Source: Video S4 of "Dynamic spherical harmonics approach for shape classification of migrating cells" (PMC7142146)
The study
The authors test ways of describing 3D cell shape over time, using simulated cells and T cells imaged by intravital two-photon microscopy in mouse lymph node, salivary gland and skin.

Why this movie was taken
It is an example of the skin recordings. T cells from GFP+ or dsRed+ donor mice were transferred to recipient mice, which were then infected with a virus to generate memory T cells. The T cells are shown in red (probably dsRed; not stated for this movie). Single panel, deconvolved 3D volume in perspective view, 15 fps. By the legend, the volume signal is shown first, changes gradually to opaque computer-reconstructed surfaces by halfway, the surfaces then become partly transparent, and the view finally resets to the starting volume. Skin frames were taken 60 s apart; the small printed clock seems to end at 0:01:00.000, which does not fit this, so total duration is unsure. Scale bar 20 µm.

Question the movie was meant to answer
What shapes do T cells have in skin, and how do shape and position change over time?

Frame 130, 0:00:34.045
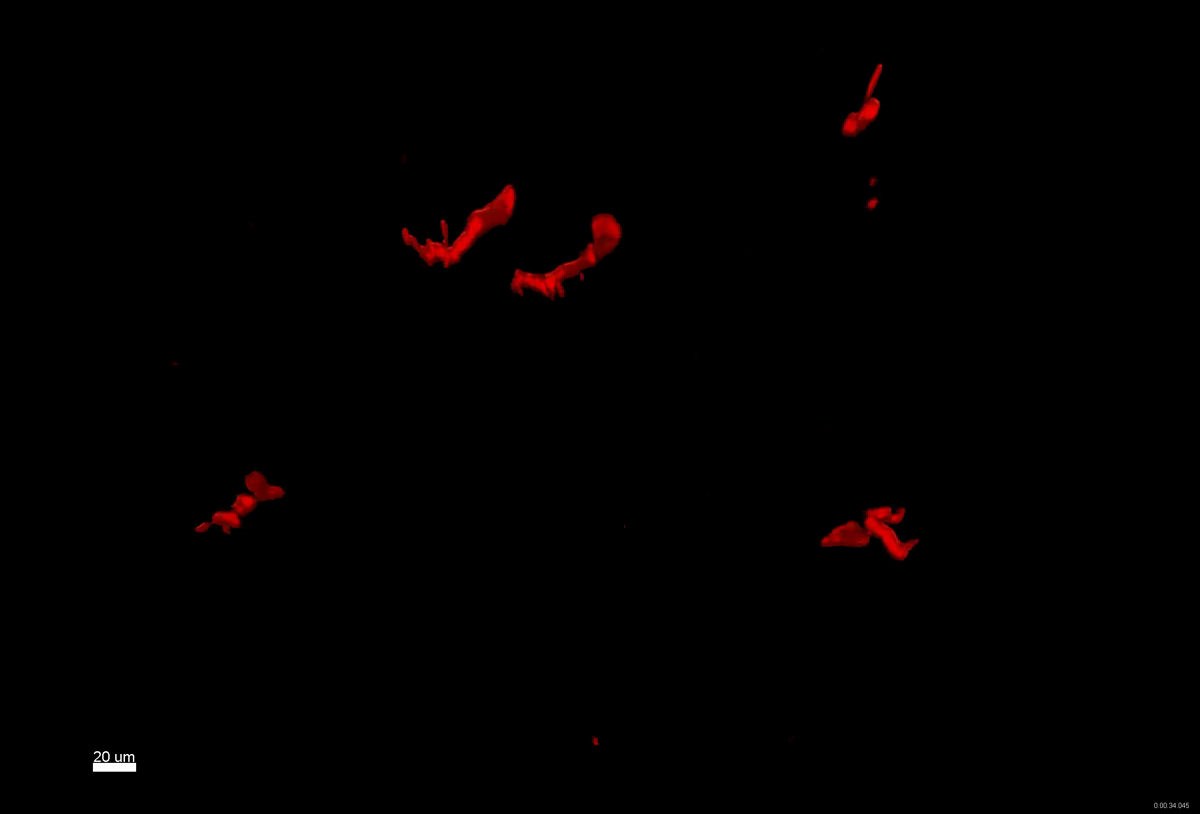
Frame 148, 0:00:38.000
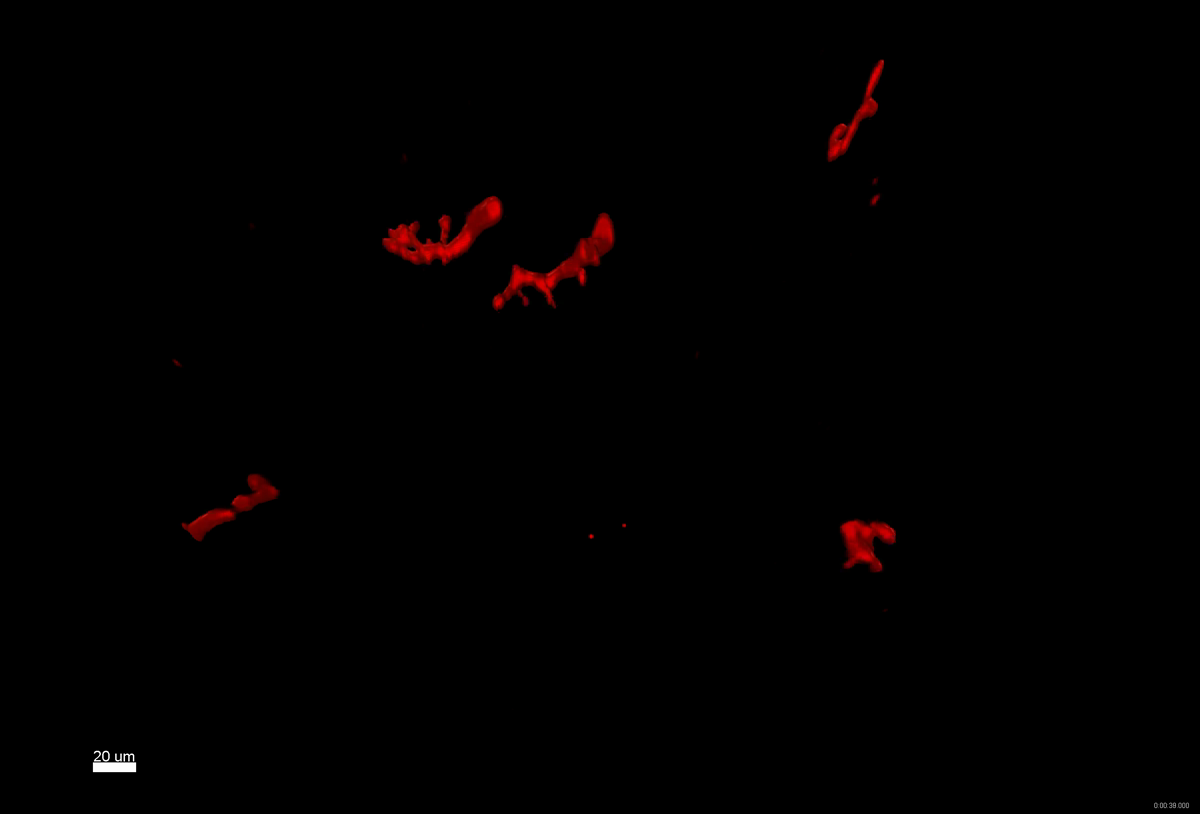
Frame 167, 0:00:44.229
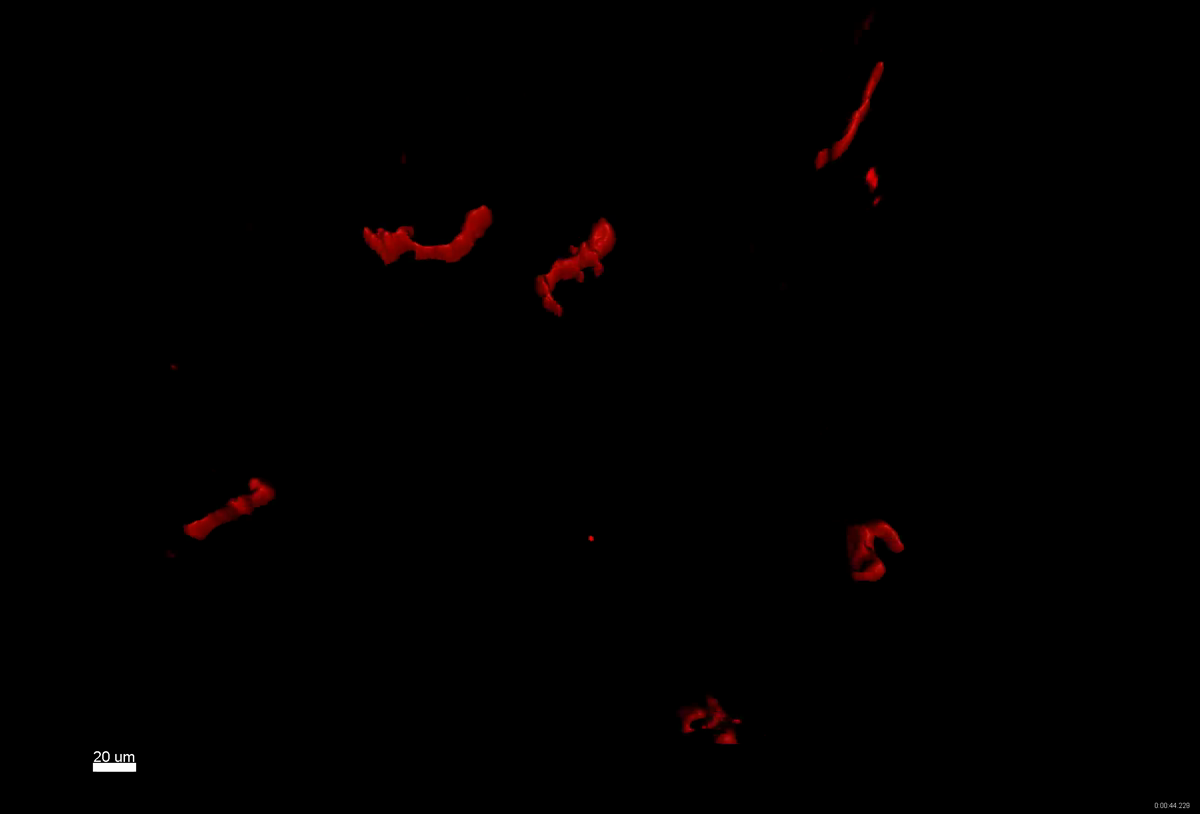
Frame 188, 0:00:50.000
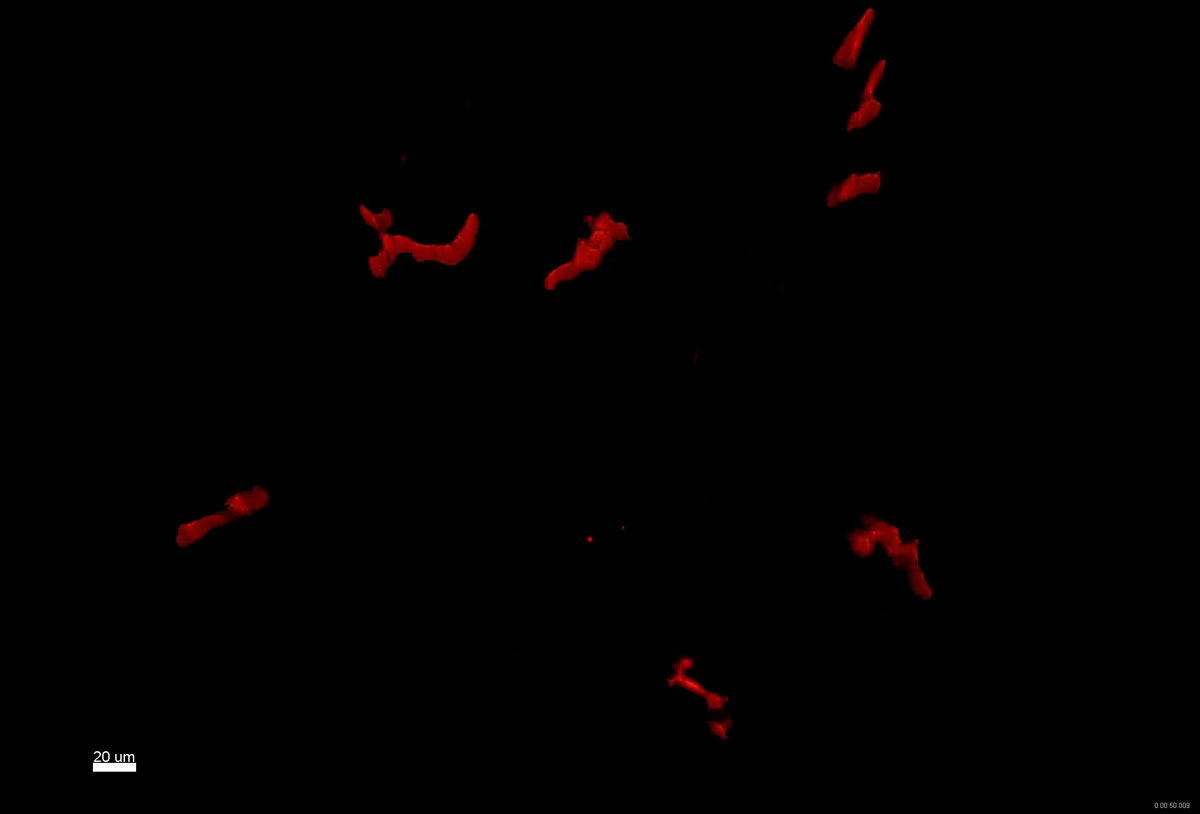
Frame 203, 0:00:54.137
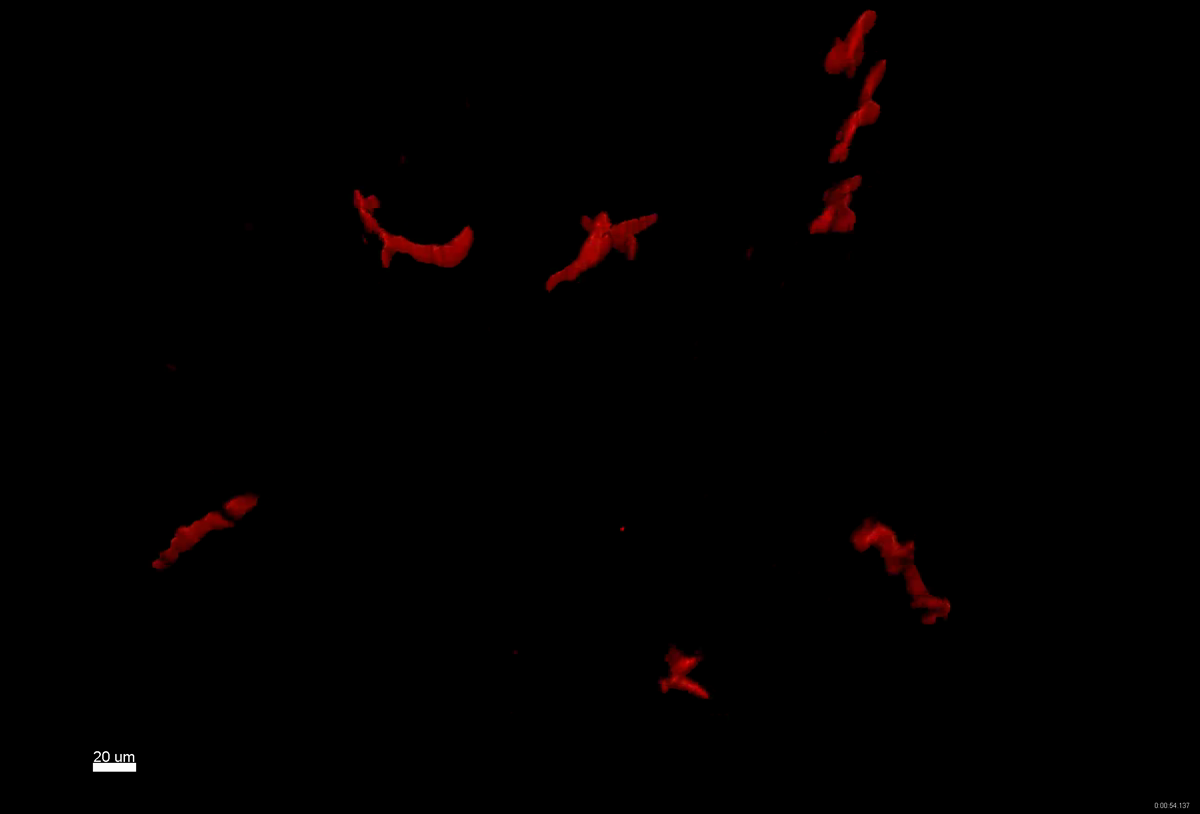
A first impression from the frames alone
The long cell slides through a bend that stays fixed in the tissue, its rear retracing the curve. Seen: from about frame 123 to 212 the lowest part of the curve stays at nearly the same place, while the front climbs away on one side and the rear descends along the curve on the other. The stationary background specks argue against drift. Inference: the cell moves like a snake along a pre-existing curved path, probably a seam between keratinocytes or along a matrix structure, so tissue geometry rather than internal polarity alone sets the whole-body shape. That matters for a shape-classification study, because the shape would partly be a cast of the tissue.

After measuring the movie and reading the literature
Skin T cell threads through a stationary bend
In living mouse skin one long T cell moves so that its tail stays in space its body already filled, while a bend in its body stays at one place; the motion is real, but nothing in the film shows whether a ready-made path in the tissue causes it.

The test that would settle the cause, a tissue channel beside the cell in 3D, cannot be run on this film, and the nearest substitute went against a fixed track for this cell. What follows supports the motion, not its cause.

A long T cell in mouse skin creeps about 31 um over frames 123-225. One bend stays in place while the cell passes: the midline keeps within 1.8 um of one point, which shifts from 78% to 11% of the way from rear to front. This was measured in one cell. Over sampled frames 145-217 its rear lies a median 0.2-0.5 um from the frame-123 midline, where a rigid copy would miss by 4-16 um. Three of four specks barely move, and the bend hardly depends on threshold.

With one rule across the movie, the long cell retraces best (0.88 um, better than both nulls in 41 of 41 pairs). Three others retrace at 1.4-1.8 um and lose to a null in 4-24% of pairs. By footprint, 7 of 7 skin tracks beat the rigid null, as do 20 of 24 in salivary gland and, weakly, 35 of 54 in lymph node. Relative to the null, skin is no stronger than gland, and cell length and frame interval differ.

Several details count against the reader's wording. The front switches branches before climbing. The rear only reaches the start of the bend, and by then a straight line fits its last stretch better. The local turn drops from 65 to 31 degrees just before the window. An earlier hook leaves rear points off the older midline.

A cell that extends in front, holds its middle and retracts behind would do all this without a seam. If fixed tracks guided it, vacated space should be re-entered. Controlled for direction and distance, the long and left cells favour untouched space, while two others re-enter vacated space about twice as often. That is an even split without significance. A spike held at the bend fits a tissue junction or a held contact.

The passages and figures seen in the source paper, including Figs 2, 5, 7, 8, S4 and S11, show shapes and classifier accuracy, not routes. The nearest paper opened, PMC7917134, already describes elongated epidermal cells moving 1-2 um/min and topography-shaped migration. Left as new is one measured example. The recorded but unshown second-harmonic signal could test a collagen route.

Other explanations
R1: cell-made path only. A cell that holds its middle without slipping retraces its own outline, with no tissue track. For: predicts all that is seen in the long cell, including the spike; long and left cells do not favour vacated space; the effect is as strong, relative to its null, in gland. Against: neighbour and right cells re-enter vacated space about twice as often as untouched space, though pixels are correlated, no significance was computed, and re-extension by a dithering cell would do the same. Likelihood 0.40.
R2: a fixed pre-existing seam alone sets whole-body shape (strong version). For: bend and crossing spike share one point, as a junction would. Against: branch switching, local turn falling from 65 to 31 degrees between frames 116 and 123, rear never rounding the bend, no re-use by this cell. Likelihood 0.07.
R3: drift, rendering or projection artefact. Against: three steady specks, differently moving cells, threshold independence, continuity through the volume-to-surface fade. Depth motion could distort the bend angle but would hardly hold one point fixed while its body position runs from 0.78 to 0.11. Likelihood 0.03.

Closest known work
Nearest, opened by keyword passages: PMC7917134, a 2021 review. Epidermal memory cells are elongated, extend and retract dendrites and move 1-2 um/min along the bottom keratinocyte layer; gland cells insert protrusions into permissive gaps, then translocate the body; topography shapes movement. Left as new: only the measurement that one skin cell's bend stays fixed while its body passes, and how closely the rear retraces.
Also opened in passages: PMC4099935 (skin environment appears to dictate T cell shape; no path analysis). PMC2276041 (T cells in collagen; front extension, rear retraction, contact guidance; in vitro). PMC7393769 (Th1 cells crawl along fibronectin and collagen fibres in inflamed dermis, fibres labelled). PMC7265309 (dendritic cells probe several channels and retract all but one).
Not opened: Ariotti 2012 (PMC3511734), cited in PMC4099935. The search was limited to open papers, so an earlier description may have been missed.

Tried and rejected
Drift and threshold dependence: too small, apart from spike-biased frames. Rigid and chord nulls: rejected for the long cell overall, but chord not rejected at 221-225, and the other three cells lose to a null in 4-24% of pairs. Re-use of vacated tissue as proof of a seam: uncontrolled version mixed; controlled for polarity and distance, 2 of 4 for and 2 of 4 against. Skin specificity: not supported. Lowest midline point as a bend marker: unreliable when the front sends a branch down, so a fixed-point measure replaced it. The fixed point was chosen after looking at the data.

